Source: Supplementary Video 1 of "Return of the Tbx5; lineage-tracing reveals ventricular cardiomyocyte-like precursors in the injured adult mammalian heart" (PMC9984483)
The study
The authors use mice carrying a tamoxifen-inducible Tbx5-CreERT2 transgene and a Rosa26R-eYFP reporter, so that cells expressing Tbx5, a heart development transcription factor, and their descendants can be labelled with YFP. They study these cells in embryonic stem cell cultures, embryonic material and adult hearts.

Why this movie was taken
It accompanies the figure the paper cites for testing this transgene on embryonic cardiac cells ex vivo. It is therefore probably a piece of cultured mouse embryonic tissue from that line; the exact tissue, stage, days in culture and tamoxifen treatment are not given in the text available. The frames look like transmitted light with a pinkish background, in a single panel; no fluorescent marker is evident and no structures are labelled. No clock or scale bar is printed, and the frame interval is not stated, so whether it plays in real time is unknown.

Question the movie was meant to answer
Not stated; probably, does the cultured tissue show any activity or change during the clip, and if so, where and in what pattern?

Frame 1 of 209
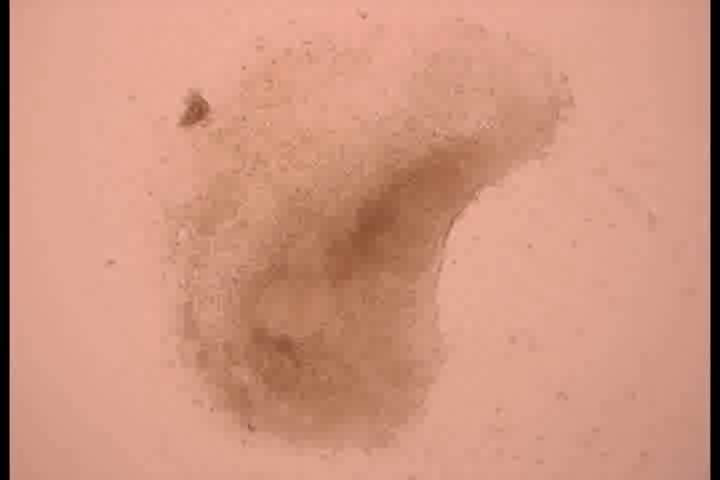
The system is probably a piece of embryonic mouse heart kept alive in culture, an explant that has settled and spread on its dish. Its dense core, where tissue is thick enough to absorb more of the transmitted light, runs as an elongated ridge with a second dense patch at the broader end. Around these the tissue thins into a granular skirt, probably cells that have crawled out of the explant and flattened. One flank ends in a smooth, concave margin, as expected of a cohesive sheet held under tension between two anchored ends, while scattered single cells or debris lie beyond it.

In embryonic hearts generally, cardiomyocytes beat without nerves: pacemaker-like cells depolarise spontaneously, gap junctions pass the action potential to their neighbours, and the calcium that enters and is released from internal stores drives sarcomere shortening. Tbx5 helps switch on the genes behind this contractile and conduction machinery, so the CreERT2 transgene should mark such cells, although no YFP is shown here.

The clip can test whether the explant still contains working, coupled myocardium. For now the tissue looks cohesive and attached, but one frame cannot tell whether it is quiescent or caught between beats, nor which region holds muscle.

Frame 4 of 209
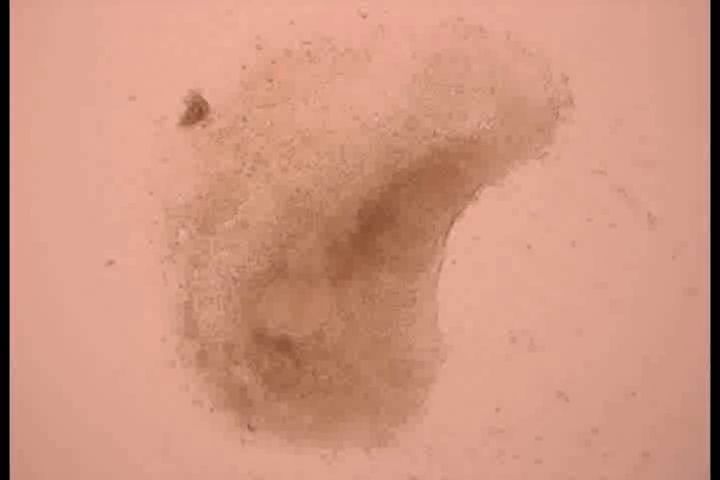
The explant stays mechanically at rest over these few frames. The dense ridge, the second dense patch and the taut concave margin all hold their shape and position, and so do the cells or debris around them. The tissue's crisper grain comes from the video encoding sharpening, not from cells moving or rounding up.

This stillness does not yet argue against working muscle. Between beats, cardiomyocytes pump calcium back into their stores and out of the cell, so myosin lets go of actin and the tissue lies relaxed while pacemaker-like cells drift back toward threshold. If the clip plays near real time, three frame steps cover about a tenth of a second, which would fit inside such a pause, since cultured embryonic heart tissue often beats about once or twice a second. A quiescent or non-muscle explant would look the same so far.

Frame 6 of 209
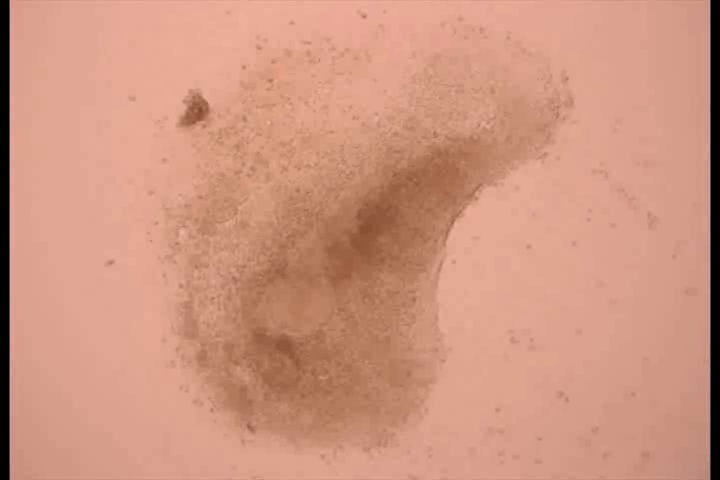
The explant is still mechanically at rest: the ridge, the concave margin and the loose cells or debris keep their places, with no local shortening or tug on the surrounding skirt. Two more frames without movement only lengthen the pause slightly, so relaxed myocardium between beats and non-contractile tissue remain equally possible.

As the encoding sharpens, the tissue's architecture reads better. The second dense patch now looks like a curved, thicker band around a paler centre, and a rounded pale area lies between it and the ridge. These could be folds or walls around small fluid-filled spaces, as embryonic heart tissue can keep parts of its chambers in culture, or simply places where the cell layer is thinner; transmitted light cannot separate the two. If muscle is present, a contraction would probably show first as these edges being drawn together or displaced.

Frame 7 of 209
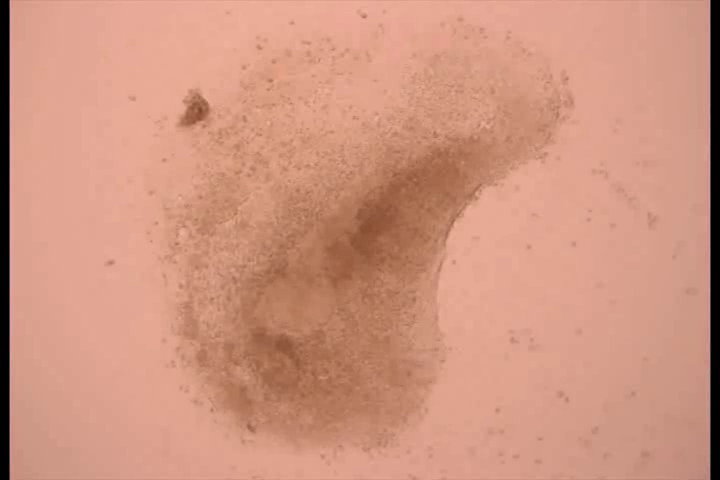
The explant stays at rest through this single step. The ridge, the curved band, the pale area between them and the taut concave margin all keep their outlines, so no part of the tissue has visibly shortened. The loose cells or debris beyond the margin also hold their places, which gives a fixed reference for judging any later pull by the tissue. The slight gain in contrast along the ridge is encoding refinement, not thickening of contracting tissue.

One more still frame adds almost nothing to the choice between relaxed muscle and tissue that does not contract. Calcium or voltage could also change within cardiomyocytes without showing here, because transmitted light reveals activity only once sarcomeres shorten enough to move the tissue.

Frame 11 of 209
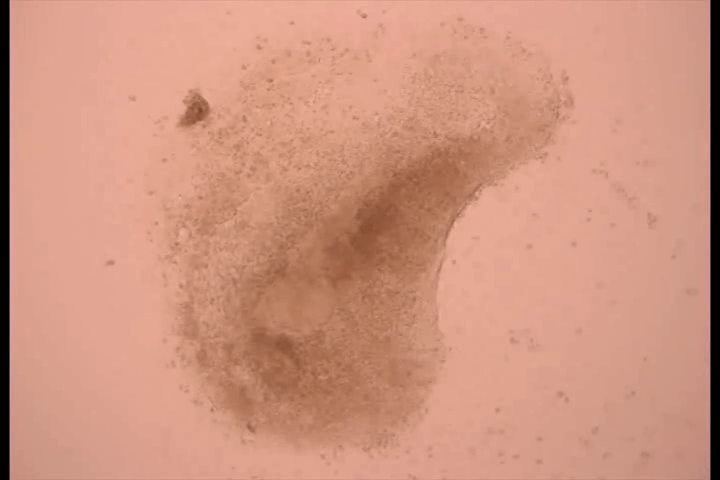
A small part of the explant gives its first twitch in this interval. Tissue on the outer flank beside the pale pocket starts to gather between frames 7 and 8, is most drawn in at frames 9 to 10, and is already letting go by frame 11. The crease in the outgrowth and the pocket's outer rim shift toward a common point on that flank while the skirt outside it moves inward, so the tissue shortens there rather than drifting as a whole. The ridge, the concave margin and the loose cells or debris stay put.

An inward pull from opposite sides that reverses within a few frames fits cardiomyocytes in which calcium has let myosin shorten the sarcomeres, with attached neighbours absorbing the rest of the pull. The movement is tiny, well under one per cent of the explant's length, and the video is still coarse here, so its full size is uncertain. One twitch cannot show whether there is a pacemaker rhythm. At a typical video rate, this first beat comes about a third of a second into the clip.

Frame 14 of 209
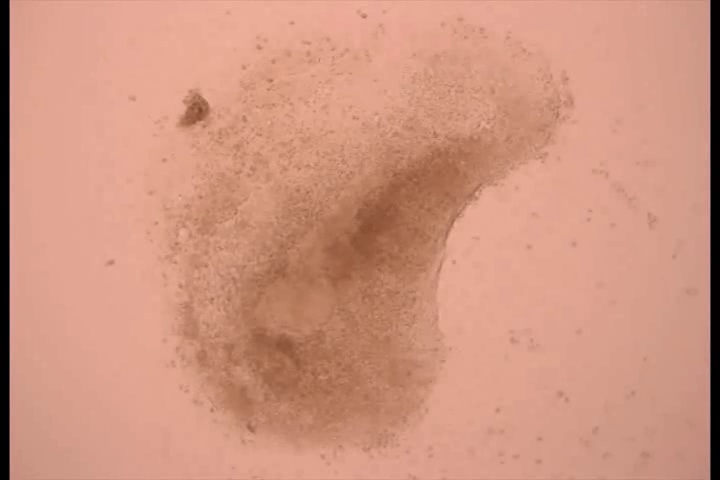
The twitching flank finishes relaxing. The pocket's outer rim, the outgrowth's crease and the skirt outside them move apart again and are back at their resting positions by frame 13, and nothing further happens by frame 14. The ridge and concave margin take no visible part.

This return supports a contraction, because relaxing cardiomyocytes pump calcium back into their stores and out of the cell, so cross-bridges detach and the stretched neighbours and matrix pull the tissue back to its resting length. A migrating or tearing sheet would not recover. If the clip runs near real time, the whole movement lasted about a fifth of a second, a plausible twitch for embryonic myocardium. The muscle is probably now in the pause in which pacemaker-like cells drift back toward threshold.

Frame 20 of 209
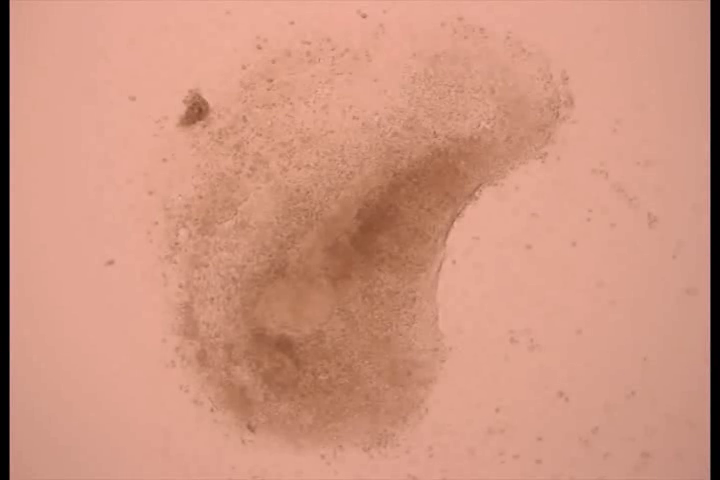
The explant rests between beats for most of this interval and then starts its second twitch. From frame 13 to about frame 19 the flank beside the pale pocket holds its resting length. By frame 20 the tissue there has begun to gather again, with the crease and the pocket's outer rim moving toward the same point as before. The ridge, the curved band's far side and the concave margin do not follow.

A quiet gap of about seven frames followed by renewed shortening in the same place suggests that one group of cardiomyocytes is being re-excited, probably by spontaneously depolarising cells within or next to it. The pale area's cleaner, rounder rim at the end is mostly encoding refinement, not filling of a cavity. Its outline still slightly favours a small fluid-filled space or thin-walled pocket over a random thin patch.

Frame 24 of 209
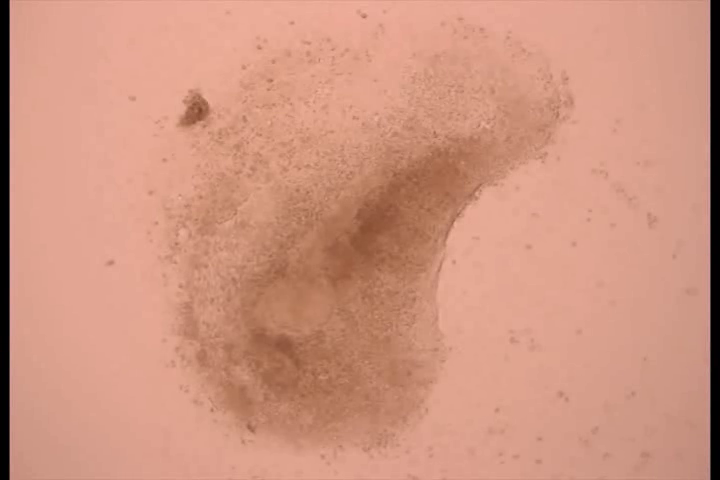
The flank beside the pale pocket completes its second beat. Tissue gathers toward its focus until frame 22 and has largely relaxed by frame 24. The outer rim of the pocket is drawn away from the ridge as the muscle beside it shortens, while the ridge and concave margin stay still. The slight softening of the interior comes with this real, very small displacement, although encoding adds to it.

The two peaks lie about 13 frames apart. If the clip runs near real time, at 25 to 30 frames per second, that is roughly two beats per second, a plausible rhythm for spontaneously beating embryonic myocardium in culture. The second beat repeats the first in place and direction, as expected when the same coupled cardiomyocytes fire each time. The steady concave margin shows only balanced passive tension and does not identify muscle; that evidence comes from the flank.

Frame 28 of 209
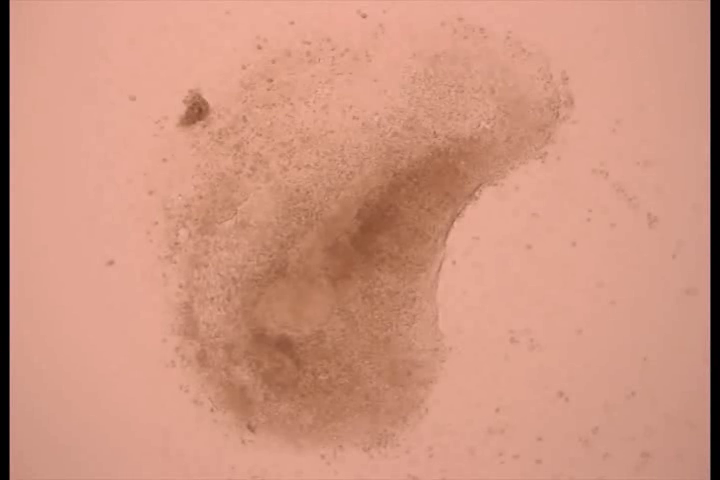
The beating flank finishes relaxing and then rests. By frames 25 to 26 the crease, the pocket's outer rim and the nearby skirt have regained their resting positions, and they hold them to frame 28. The ridge, the concave margin and the lone cell or debris outside have not moved.

The muscle is in its diastolic pause: with cytosolic calcium low, the sarcomeres are slack and elastic neighbours set the length. The outgrowth's crease lies close to the beating tissue and so reports its pull, returning as that pull ends. Whether the rest of the skirt is alive or migrating cannot be judged. Outgrowing cells, often fibroblast-like or epicardial in heart explants, typically crawl only micrometres to tens of micrometres per hour, far too slowly to see if this clip runs near real time.

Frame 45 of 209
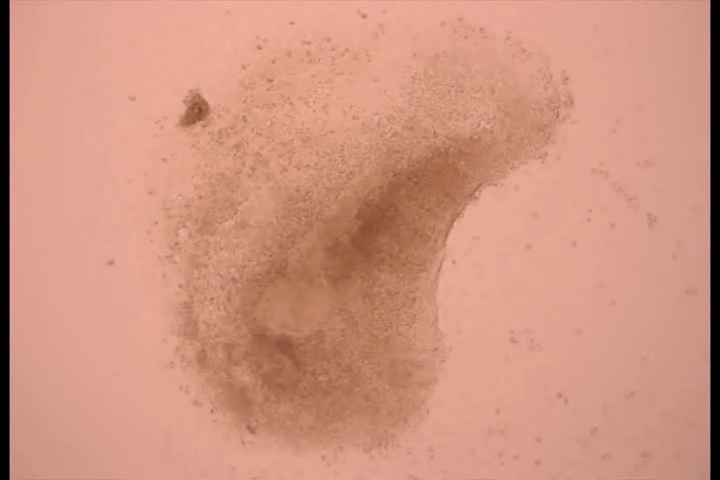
The explant beats once more in this interval, and the sharper video now shows the contraction's shape. Shortening starts at about frame 33, peaks at frame 35 and is nearly over by frame 38. Tissue on the pocket side is pulled outward, tissue above and below moves toward the middle of the flank, and the outer skirt moves inward, so everything converges on one point between the pale pocket and the explant's edge. By frame 45 it has all returned to its resting place.

This convergence identifies active shortening within the flank; drift or a change of focus would move the tissue one way or scale the whole field. It takes about three frames to shorten and slightly longer to recover, as when calcium is released quickly and cleared more slowly. The ridge and concave margin are not pulled measurably, so the force is local and absorbed within a short distance. The peak again comes about 13 frames after the previous one.

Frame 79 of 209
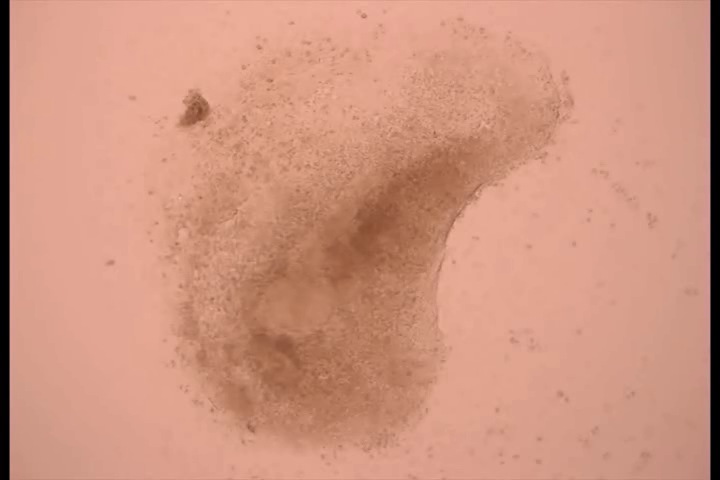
The flank beside the pale pocket beats three times, most strongly drawn in at about frames 48, 61 and 73, and is at rest again at frame 79. Each beat repeats the same convergence and the same quick recovery, so the explant's architecture ends unchanged. The spacing stays close to 13 frames, about two per second if playback is near real time, which points to a steady pacemaker, probably within or coupled to this muscle.

The neighbours are towed in proportion to their closeness. The outgrowth's crease and the dark spot on the curved band are carried slightly toward the focus with each beat, the pocket's far rim moves only about a third as far as its near rim, and the ridge and concave margin hardly move. The pocket is therefore stretched a little by muscle beside it instead of being squeezed, and the surrounding tissue behaves as a passive elastic load.

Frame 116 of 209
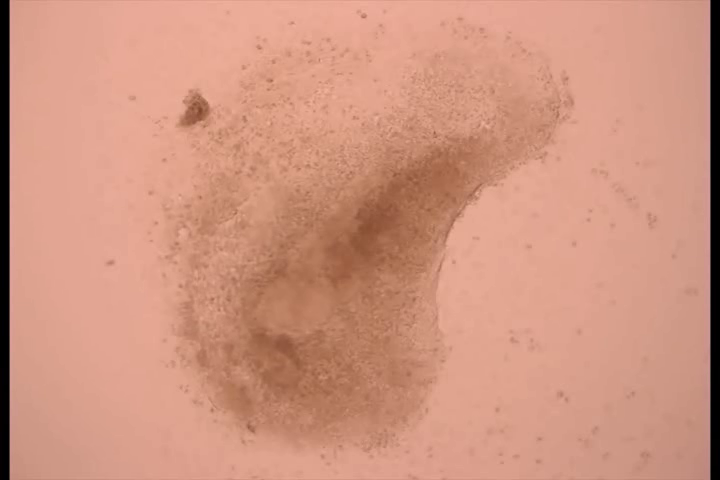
The same flank beats three more times, with peaks at about frames 86, 99 and 112, and rests in between. About a quarter of the explant's area moves noticeably with each beat, but the ridge's core, the concave margin and the arm of tissue beyond the ridge remain almost still. The contraction is thus local: either only this flank holds working muscle, or excitation does not pass from it to muscle elsewhere.

Within the moving area, all parts reach their peak within about one frame of each other, too close together to follow a wave. Cardiomyocytes here are probably well joined by gap junctions, although passive dragging of neighbours would also look simultaneous. The rhythm is about two per second at a typical video rate. Encoding is not its source, because the movement is directional and confined to one place, and the video's own refreshes come about every 48 frames. The tissue returns to the same resting length each time, with no sign of fatigue or sustained contracture.

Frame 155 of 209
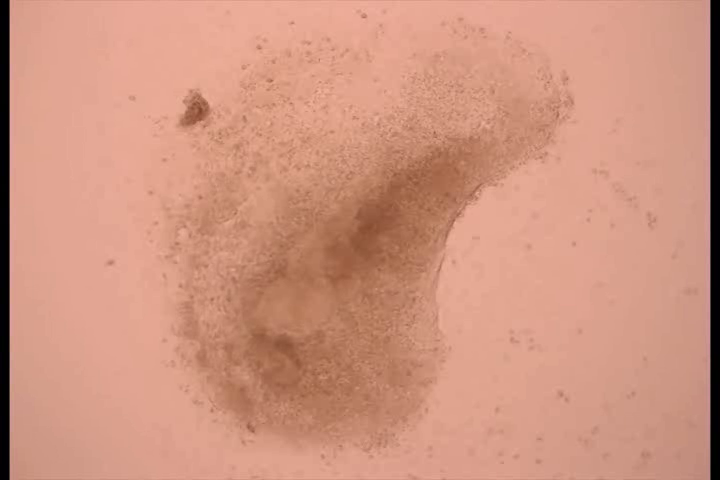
The flank keeps its rhythm, shortening at about frames 125, 137 and 150 and relaxing fully between beats, so the ridge, pocket and curved band end at their earlier spacing. The peaks are still just under 13 frames apart, a regularity that fits one dominant pacemaker; several independent foci would drift in and out of step.

The thin outgrowth takes part where it adjoins the beating tissue. Its crease is drawn toward the same focus and released, and the skirt at the explant's edge moves inward, while the lone cell or debris outside stays in place. Displacement falls away toward the ridge and the far side of the curved band, as expected when muscle pulls on an adherent sheet. The brief whole-field change in sharpness near frame 145 is a video refresh and is not part of the beat. Cells in the rest of the outgrowth show no beat of their own.

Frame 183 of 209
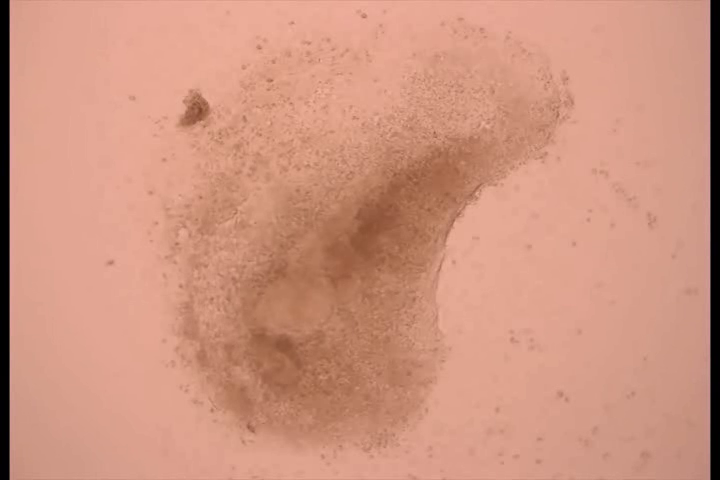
The flank beats at about frames 163 and 176 and is relaxed by frame 183, with no net change in the explant's resting form. Both beats converge on the same point between the pocket and the outer edge, so the working muscle and its pacing have not shifted.

The pale pocket shows how the load is shared. During each beat its rim next to the muscle is drawn outward further than its rim beside the ridge, widening it by about one per cent, and it springs back as the muscle relaxes. If it is a fluid-filled space, the muscle is tugging on its wall and is not squeezing it closed, so there is no evidence of pumping. The dark spot on the curved band is towed slightly in the same direction. The beating shows working cardiomyocytes, but says nothing directly about Tbx5: the label is not visible here, and a cell can express the gene without contracting.

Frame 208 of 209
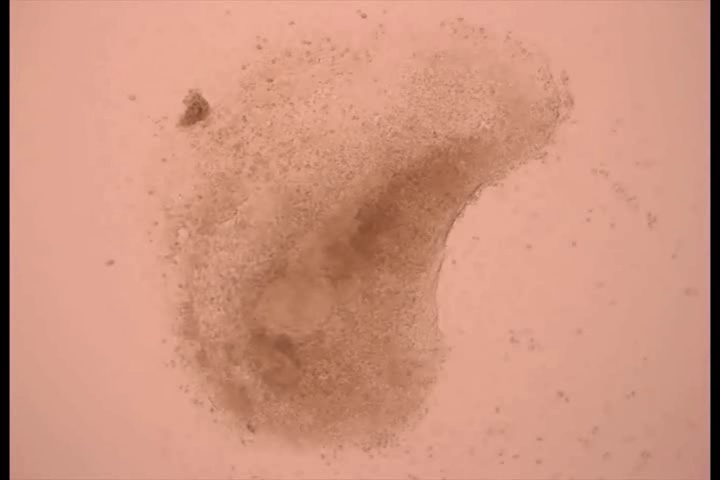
The flank beats twice more before the clip ends, but the first of these beats comes late. It peaks at about frame 192, some 16 frames after the previous one, and the next follows after the usual 13 frames, at about 204. By frame 208 the tissue has almost fully relaxed. A lengthened pause followed by a normal interval could be one slow pacemaker cycle, as spontaneous rhythms commonly vary from beat to beat; repeated frames in the recording could also produce it.

The pull again converges on the same point and tows the nearby crease, while the concave margin and the lone cell or debris stay in place. The video refresh near frame 193 disturbs the whole field, including empty medium, and makes the strength of this beat hard to judge. The explant's resting form is the same as at the start, so beating for about seven seconds, if playback is near real time, has left no lasting shortening or tearing. Tissue elsewhere stays still, which cannot show whether it is alive or contains resting muscle.

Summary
The system is probably cultured embryonic mouse heart tissue: a thick ridge and a curved band beside a pale pocket, surrounded by a thin outgrowth. One part of it beats. Tissue on the outer flank beside the pocket, away from the concave margin, draws together toward one point and springs back 16 times, with peaks at about frames 9, 22, 35, 48, 61, 73, 86, 99, 112, 125, 137, 150, 163, 176, 192 and 204. In such tissue, pacemaker-like cells generally trigger action potentials that spread through gap junctions, and calcium drives sarcomere shortening.

The beats are regular, just under 13 frames apart except for one interval of 16. Near real time, at 25 to 30 frames per second, this is about 2 to 2.3 per second. The movement is small, about 0.3 per cent of the explant's length at most, but about a quarter of its area is pulled along. The ridge's core, the concave margin and the far arm stay almost still, and the explant's resting form does not change.

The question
The movie answers its probable question: the cultured tissue shows rhythmic, local contraction on the flank beside the pale pocket. Confidence is high that this is real movement, because opposite sides converge, the focus stays fixed, loose debris does not move, and the video's own refreshes come about every 48 frames. Unknown frame timing leaves the absolute rate uncertain.

This clip shows no label. The paper's companion clip with the same caption shows fluorescent cells, presumably YFP, in what appears to be the same field, since the large piece of debris matches. The largest fluorescent cluster lies over the beating flank and converges on the same place, while a second cluster nearer the concave margin stays nearly still. Labelled cells are therefore in the beating tissue, but the overlap alone does not show which of them contract by themselves.

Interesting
First, beating is confined although the tissue is continuous. Either only this flank holds working muscle, or muscle elsewhere is not coupled to it. Calcium imaging of the whole explant would separate the two, and a gap-junction blocker would test coupling. Blebbistatin should stop the motion but spare calcium transients. My confidence in the confinement is high, in its cause low.

Second, one interval is about three frames longer than the others. A steady pacemaker with one slow cycle could explain it, but repeated frames could too, and changes in beat size are mixed with video encoding. My confidence is low. Longer calibrated recordings, with and without isoproterenol, should show how rate and strength vary.

Third, the round pocket is stretched by about one per cent with each beat instead of being squeezed. It could be a remnant chamber or cyst, or simply thin tissue, and the beat need not pump fluid. My confidence in its identity is low. Confocal sections stained for cardiac troponin T and endocardial markers, with YFP, would identify its wall and test whether the still labelled cluster contains muscle.

